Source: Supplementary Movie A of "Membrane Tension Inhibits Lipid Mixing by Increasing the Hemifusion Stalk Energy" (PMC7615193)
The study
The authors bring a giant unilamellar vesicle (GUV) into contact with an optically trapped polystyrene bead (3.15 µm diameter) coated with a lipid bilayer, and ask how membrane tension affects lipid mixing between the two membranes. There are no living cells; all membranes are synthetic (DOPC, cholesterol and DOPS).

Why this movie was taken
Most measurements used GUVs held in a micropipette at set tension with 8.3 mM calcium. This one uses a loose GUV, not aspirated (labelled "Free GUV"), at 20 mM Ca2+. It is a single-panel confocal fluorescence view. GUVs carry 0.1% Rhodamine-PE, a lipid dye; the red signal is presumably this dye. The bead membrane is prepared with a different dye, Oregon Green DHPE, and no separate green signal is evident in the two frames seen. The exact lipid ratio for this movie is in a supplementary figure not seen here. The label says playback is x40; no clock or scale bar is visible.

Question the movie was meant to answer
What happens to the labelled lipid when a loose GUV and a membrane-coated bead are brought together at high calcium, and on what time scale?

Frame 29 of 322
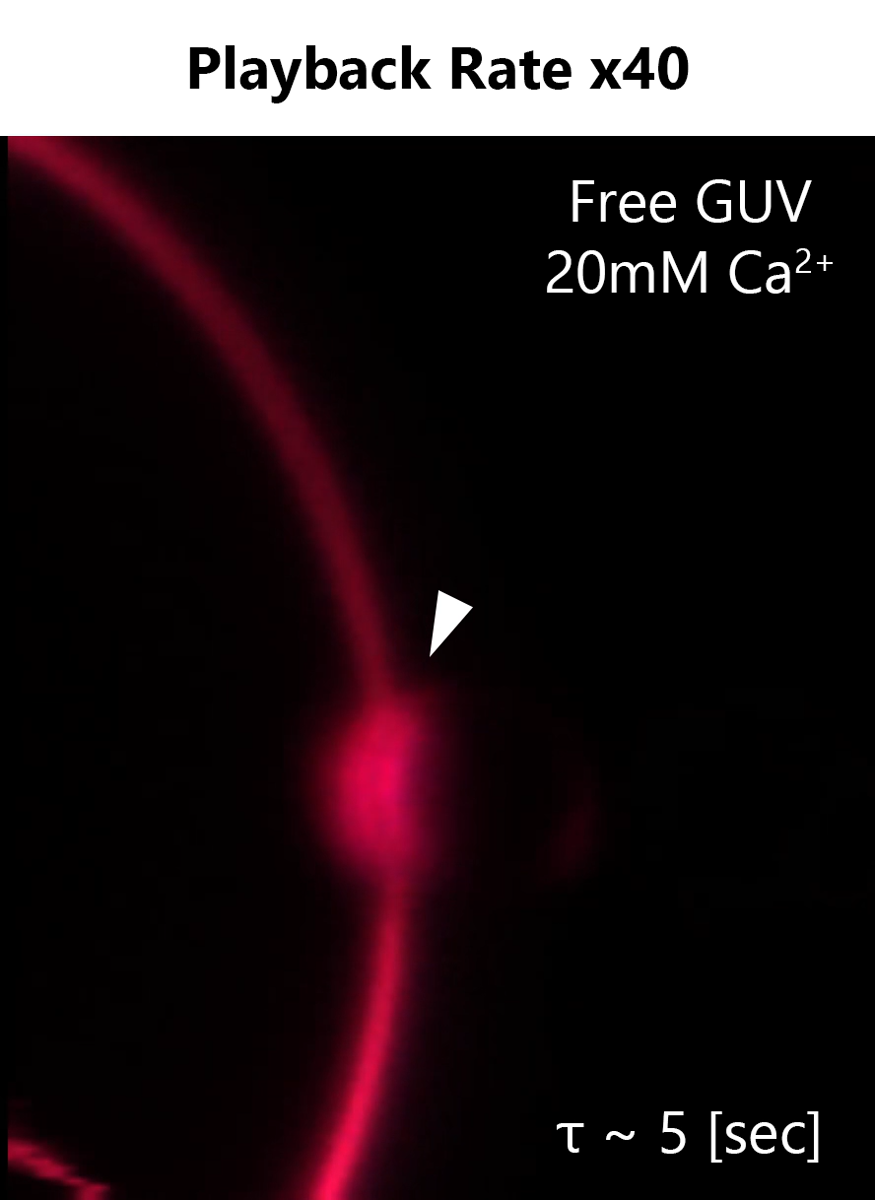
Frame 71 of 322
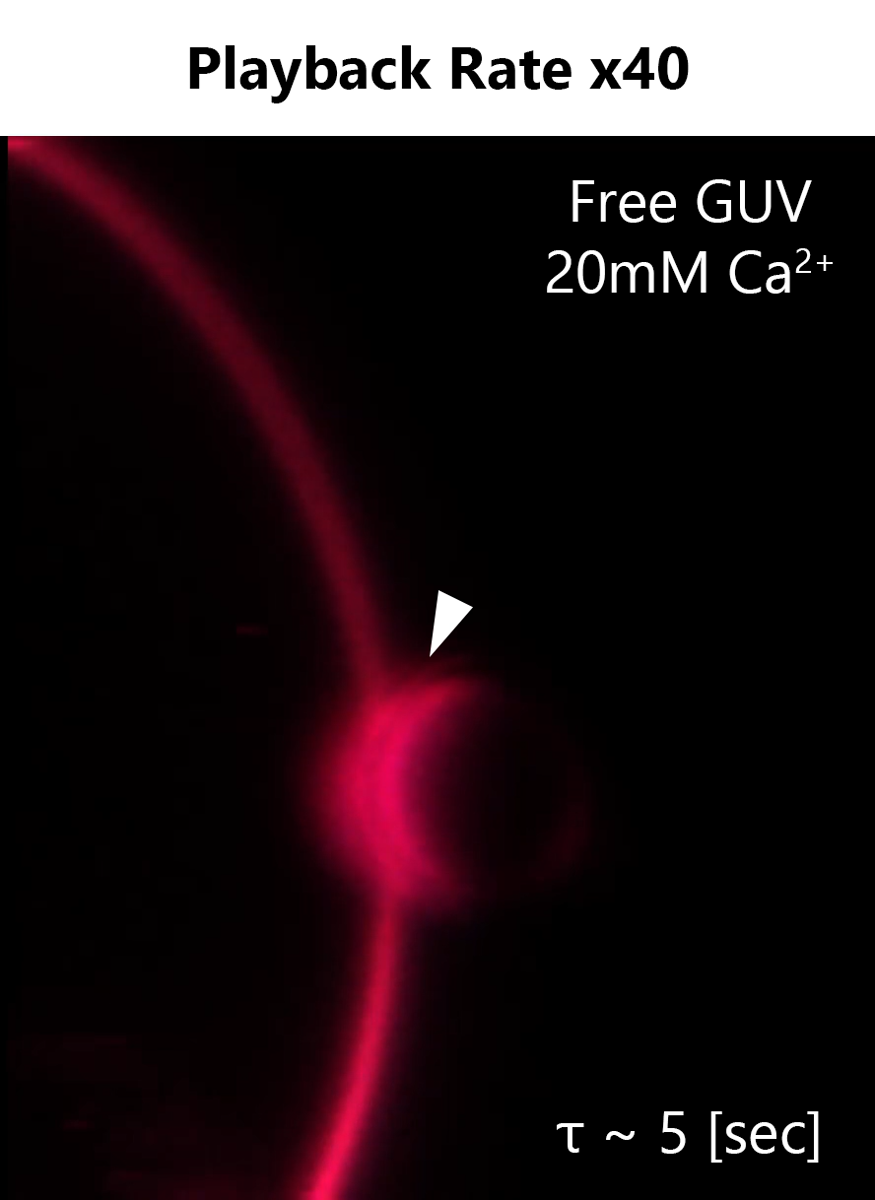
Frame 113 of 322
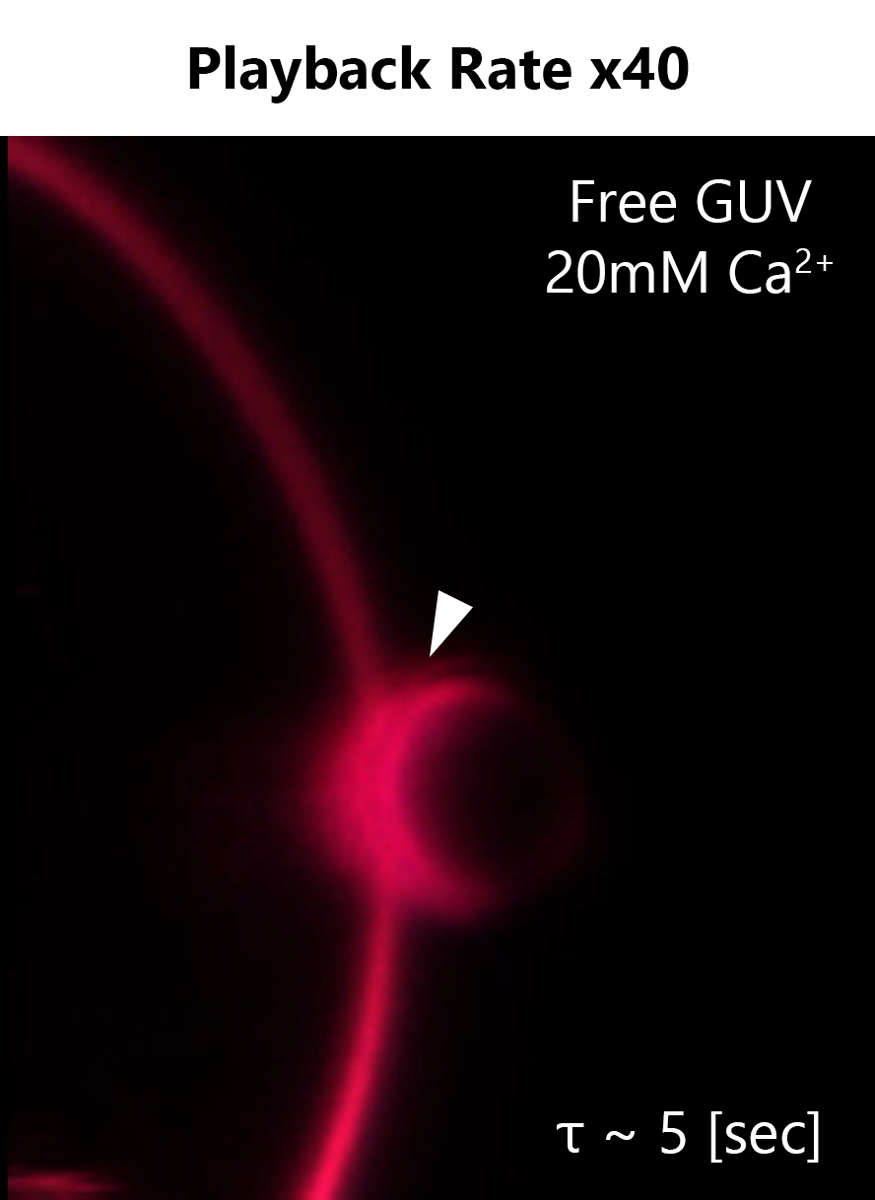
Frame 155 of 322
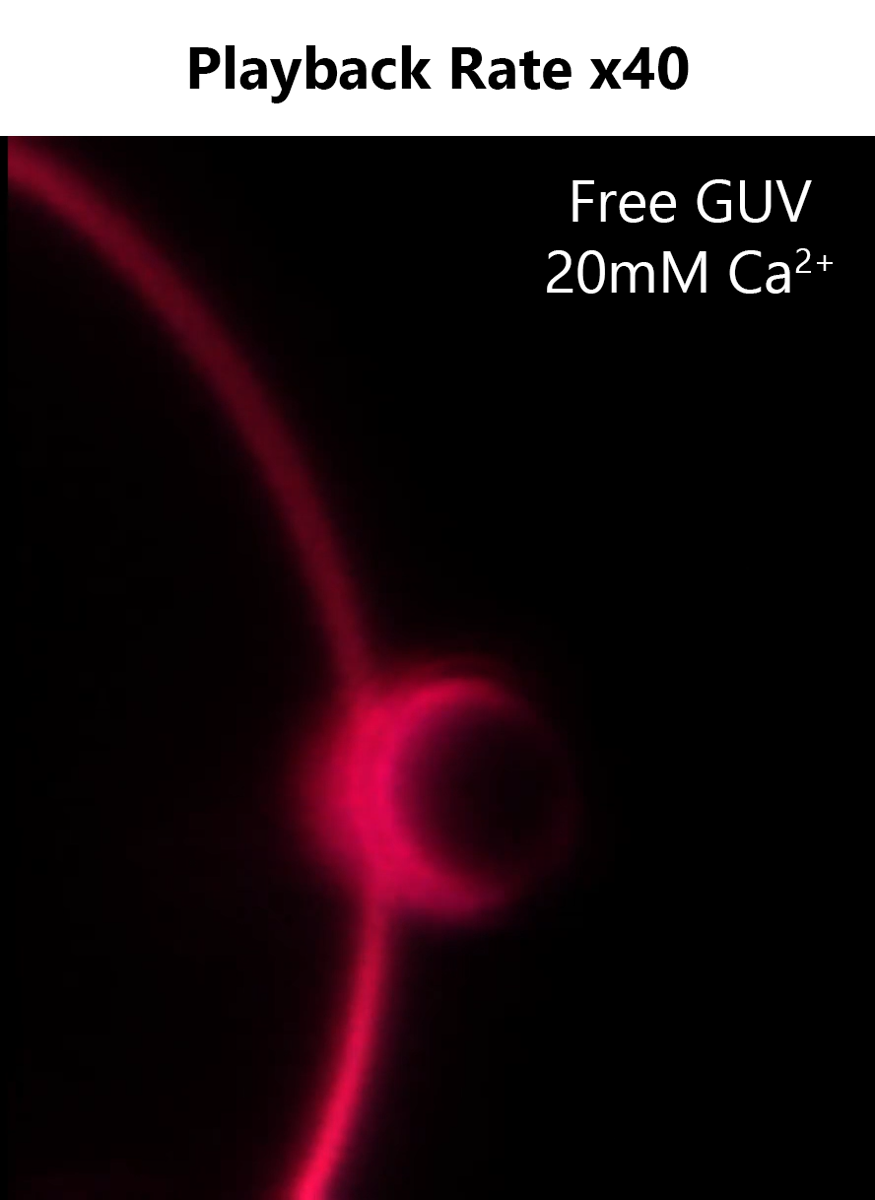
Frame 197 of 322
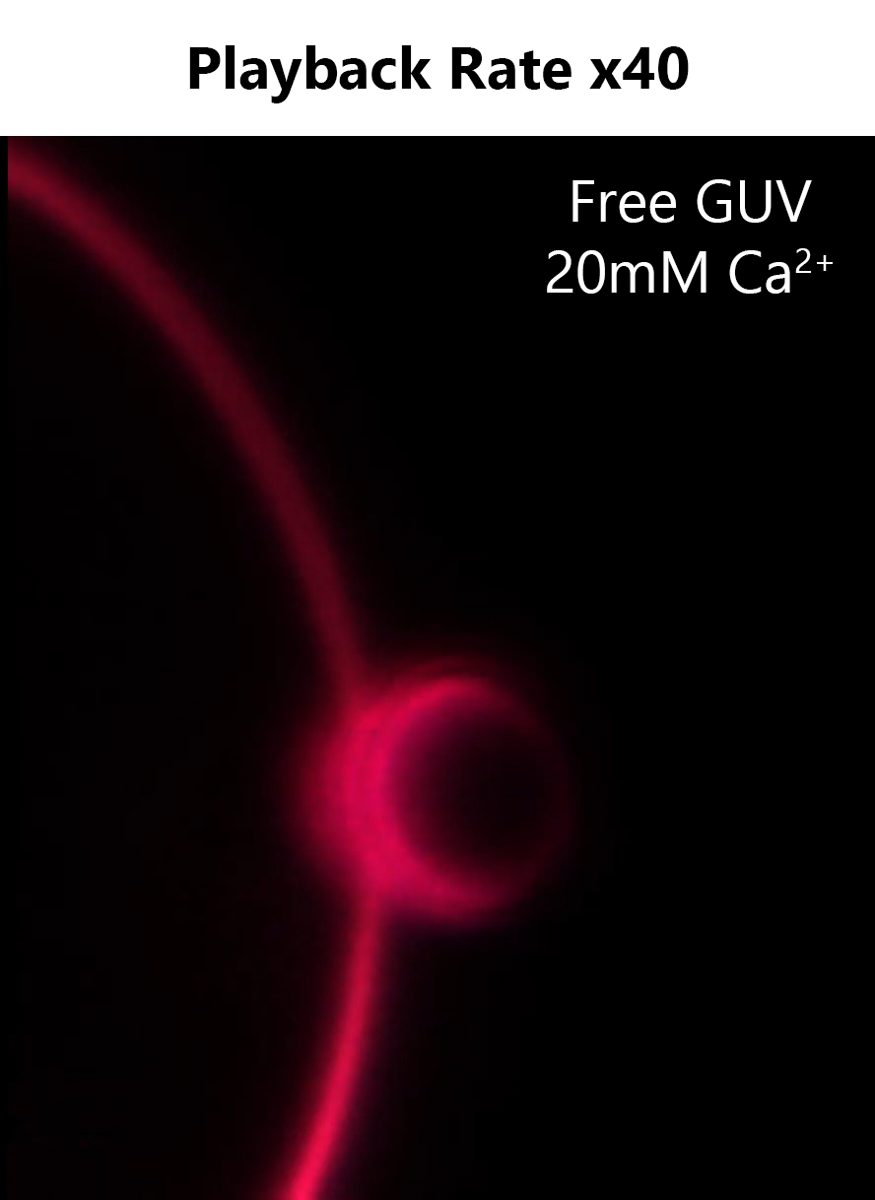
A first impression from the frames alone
Vesicle lipid advances over the bead very slowly and never loses its gradient. Frames: Rhodamine-PE first curves off the contact at frames 29-37. It extends along both arms, and a graded, nearly closed ring is present only at the end, with the far rim still about a fifth of the contact signal. Established: freely diffusing bilayer lipid should even out over a 3.15 µm bead in seconds, and a narrow connection alone would leave the bead dim but even. Inference: lipid on the bead is strongly hindered, by calcium-bound phosphatidylserine, support drag or patchy coating, or an adhered vesicle layer is creeping over the bead. Either way the delay τ and the filling time would be set by different steps, so filling speed cannot be read as fusion speed.

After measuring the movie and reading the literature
Vesicle lipid spreads slowly and unevenly over bead
In one recording, dyed lipid from a vesicle reached a membrane-coated bead within seconds of contact but took more than three minutes to creep around it, and was still uneven when the movie ended; why it moves so slowly was not tested.

What would settle the cause was not available: bead photobleaching in calcium, the Oregon Green channel, or a z-stack. What follows rests on one event in the main movie.

A loose vesicle carrying red lipid touches a membrane-coated bead in 20 mM calcium. The contact brightens within one or two scans; the authors time onset at about 5 s. Spreading is far slower. The movie holds about 45 distinct scans, and SI Fig. S3A(i) shows the same event with printed times, giving about 4.9 s per scan and 220 s in all. I divided bead brightness by the vesicle rim in the same frame, because display gain changes when debris crosses. The contact plateaus by about 20 s. The equator needs about 60 s to reach half the rim level. The far pole does not move for about 100 s and ends at 0.34 of the rim, one fifth of the contact. The reader's observation holds, except that the gradient is still relaxing and the faint far rim seen at contact is not arriving lipid.

Diffusion from a fixed patch fits best near 0.006 um2/s; at 1 um2/s the bead would be even within 30 s. Since the contact fills early while the arms lag, transport over the bead probably limits filling. Movie B shows a clear partial graded advance in one of two panels and short stubs in the other. Among three beads in S3A, two end graded and one looks nearly even at 217 s, so persistence is not general.

Several results go against simple diffusion. The fitted patch exceeds the early front, a freely placed broad step fits as well or better, and the arms end brighter than the rim (1.44 at the equator), where one leaflet should give about half. Vesicle membrane creeping over the bead, or adsorbed vesicles in the coat, would add membrane. But the bead does not sink in, the front is broad, and the late excess coincides with a dimming, uneven rim, so it is suggestive only.

The paper already displays slow fill in Fig. 1C, S3A and S6B, the last two labelled 'complete lipid mixing' though graded. It leaves the gradient uninterpreted. Its delay is defined as onset, so the warning about filling speed does not undermine its conclusion. The nearest other paper, PMC4598560, reports photobleaching recovery on similar beads. New here is only the angular time course and effective rate in one event; slow lipid on a supported membrane is a known kind of result.

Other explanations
1) GUV membrane adhering and creeping over the bead, adding bilayer (about 25%). For: late arms 1.44-1.65 times the rim, where one leaflet at GUV dye density should give about 0.5, and already about 1.0 at 120 deg by 60-80 s; strong GUV adhesion at 20 mM Ca in SI S3B; faint outer arc about 0.4 um outside the ring, which may be an optical side-lobe. Bead centre shifts about 35 px while the GUV edge recedes 47 px. Against: far-pole-to-GUV-edge distance rises 188 to 201 px, so the bead does not sink in; front is broad (80-20 width 0.75-1.27 um); the late excess coincides with rim dimming, and the rim is uneven (79 to 234 along its length in frame 1).
2) Coat partly made of adsorbed vesicles joining one after another (about 15%). For: lumpy beads in S6A; detergent release of dye fits intact vesicles as well as a continuous bilayer. Against: authors read S6A as continuous; related beads in PMC4598560 had near single-bilayer thickness by EM and FRAP recovery.
3) Optical gradient or photoselection (<5%): far pole and contact share the same tangent direction, and the profile changes with time on one bead.
4) Display autoscaling: real, but cannot make a same-frame gradient.
5) Bleaching could steepen a slow gradient but not make a moving front; not measured here.

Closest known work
PMC7615193 (opened, source): slow fill and gradient displayed, not interpreted. Left as new: angular time course, far-pole delay, and an effective D from one event.
PMC4598560 (opened; nearest other paper): PC/PS-coated polystyrene beads, Doc2b/calcium hemifusion and lipid mixing between two beads, needing stalks lasting >100 s. FRAP on those beads recovered (2 NBD experiments; no rate in passages read). Same support and PS content; differs in bead-bead geometry and lower Ca; no angular gradient in passages read.
PMC9775051 (opened): calcium reduces carbonyl-region mobility in PS bilayers; not lateral diffusion on beads.
PMC11220796 (opened by keyword): lipid-coated latex beads; no FRAP value in passages returned.
PMC4704007 (abstract only): D about 2-3 um2/s in a planar supported bilayer, hundreds-fold above my effective value.
PMC4814778 (abstract only): fusion of an optically trapped silica-bead membrane with a coverslip.

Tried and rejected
A diffusion-exponent fit crashed and was redone. A fixed-width step fits badly at resolution-like 6-11 deg (0.153-0.117) and best at 30 deg (0.035) with a free position per frame; parameter counts differ, so it does not choose between models. Circle fits before frame 71 are less secure (few ring points). 30 fps was rejected because it gives 9.3 s per scan against 4.9 s printed in S3A. The outer arc was not used as proof of wrapping. Blue channel carries no separate bead signal. Upper-rim reference discarded (arrowhead contamination). Searches for coated-polystyrene FRAP and GUV-bead gradients gave no direct match.

